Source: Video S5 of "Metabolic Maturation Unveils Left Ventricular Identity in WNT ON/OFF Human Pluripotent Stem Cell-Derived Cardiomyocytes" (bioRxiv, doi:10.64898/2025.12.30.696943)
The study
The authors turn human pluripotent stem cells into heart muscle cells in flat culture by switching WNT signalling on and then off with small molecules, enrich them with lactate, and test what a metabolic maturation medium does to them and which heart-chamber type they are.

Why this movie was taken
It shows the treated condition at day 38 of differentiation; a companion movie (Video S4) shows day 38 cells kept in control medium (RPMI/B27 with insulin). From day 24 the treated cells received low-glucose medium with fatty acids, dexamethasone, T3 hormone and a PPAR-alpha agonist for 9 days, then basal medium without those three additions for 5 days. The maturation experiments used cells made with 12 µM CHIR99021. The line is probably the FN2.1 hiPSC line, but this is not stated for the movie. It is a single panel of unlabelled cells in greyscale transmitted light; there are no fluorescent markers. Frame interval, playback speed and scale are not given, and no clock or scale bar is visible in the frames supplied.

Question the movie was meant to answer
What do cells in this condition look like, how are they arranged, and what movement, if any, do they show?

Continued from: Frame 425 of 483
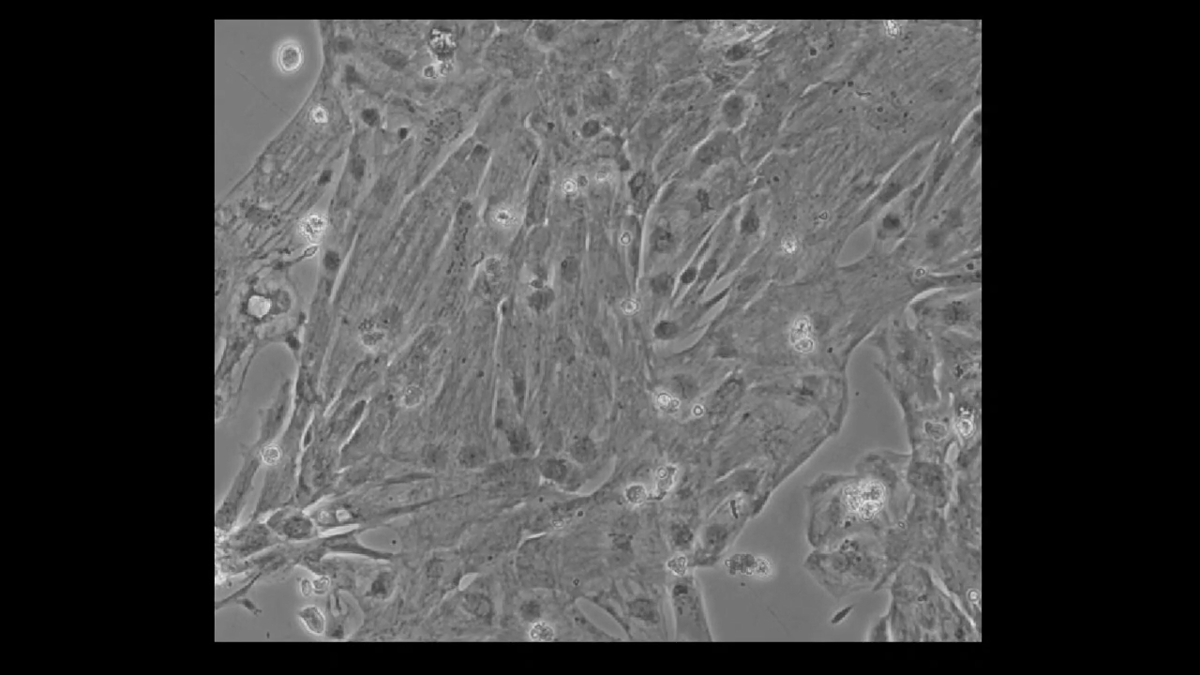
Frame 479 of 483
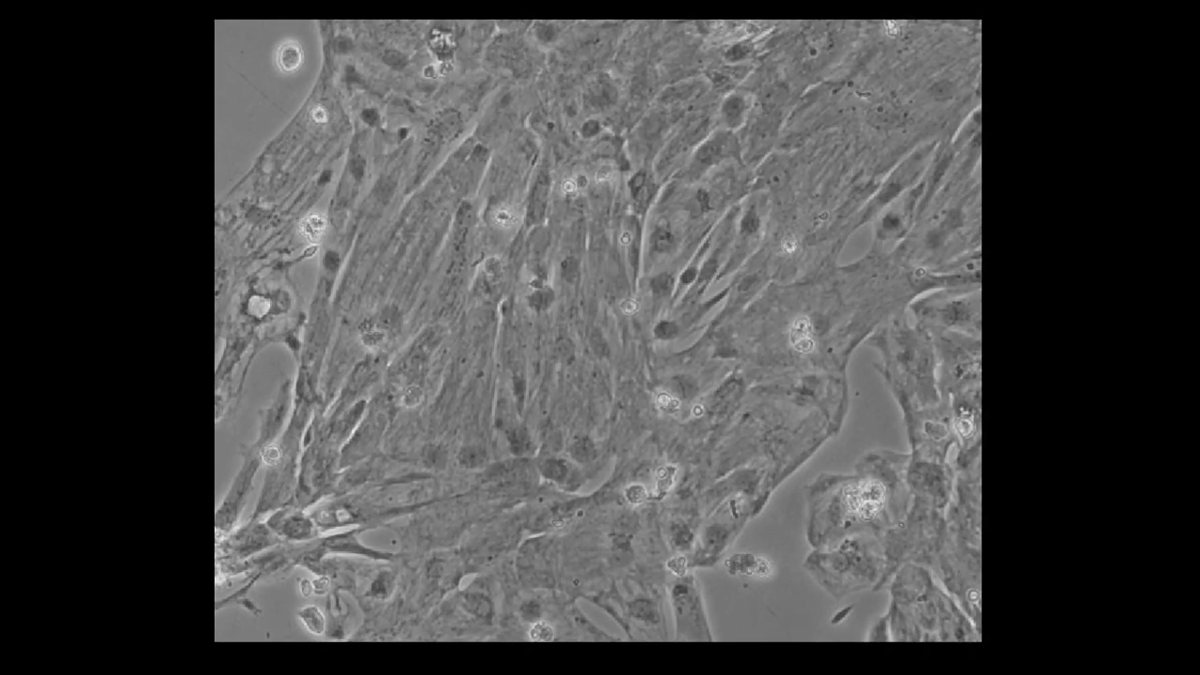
The sheet beats twice more, from about frames 435 and 462, and has almost come to rest by the current frame. Over the movie it makes 17 contractions with a visible start, besides the one already ending at the opening. They come 25-31 frames apart, about 28 on average, with no slowing and no loss of the sequence in which the aligned patch shortens, relaxes and is stretched.

The movie therefore establishes a flat, locally aligned sheet of spontaneously contracting cells whose excitation is well synchronised but whose relaxation is uneven. Stable margins and slits show that adhesions and junctions withstand the repeated pull. The true beat rate needs the frame interval, and the pacemaker's site and the cause of uneven relaxation need voltage or calcium recording. Some cells that barely move may be non-myocytes or firmly held myocytes. This movie alone cannot say what the maturation medium contributed.

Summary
In beating cardiomyocytes, depolarisation releases calcium, myosin shortens myofibrils, and calcium clearance lets the cell recoil. This broad, thin, locally aligned sheet does this throughout the movie. It opens near the end of one beat (frames 1-14), and 17 more contractions follow, the first starting near frame 20 and the last near frame 462. They come 25-31 frames apart (mean about 28), and movement lasts about 16 frames of each cycle.

The beat is widespread. Most of the cells that move start within two or three frames of each other. The central aligned patch is among the strongest movers: its two ends converge along the fibres by about a twentieth of a nuclear width while its middle stays put. It then relaxes and is briefly stretched past its resting length, while the slender bundles beyond the slits are still displaced and the strip across the large gap recovers last. Regions move in different directions, so drift cannot explain this. Gap margins and slits recover after every beat. A passing focus shift around frames 50-62 changes the rims of the round bodies only.

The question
The movie answers it. The cells are flat, elongated and joined in a near-continuous sheet, with fine lengthwise fibres and alignment that varies between patches, and they beat spontaneously, in synchrony and with very small displacement. In the control movie the cells are broader and polygonal, beat about every 51 frames and move nearly three times as far. Those differences count only if playback speed and magnification match, which is not stated, and each condition is one field. Beats per minute, chamber type and the medium's effect cannot be read from this movie.

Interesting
1. The treated cells beat about twice as often per frame as the control, although more mature cells often beat more slowly, which has been linked to more stabilising potassium current (PMC10163040). I am sure of the frame counts, not of the real rates. Recording at a known interval and temperature, with replicate wells and a pacemaker-current blocker, would test it.

2. The aligned patch is stretched beyond rest in every beat, probably by neighbours that contract for longer. A passively stretched region was also suggested in other monolayers (PMC7511828). Late reversal is seen in about 40% of clearly moving regions here and 14% in the control, so treated cells may be less uniform in how long they contract. My confidence in the stretch is high, in its cause moderate. Simultaneous calcium imaging and motion mapping would decide.

3. Fibre direction differs between patches, so contractions may oppose each other and hide force. The alignment is clear, the consequence is a guess. α-actinin staining, traction-force microscopy and micropatterned substrates would test whether common alignment increases shortening.

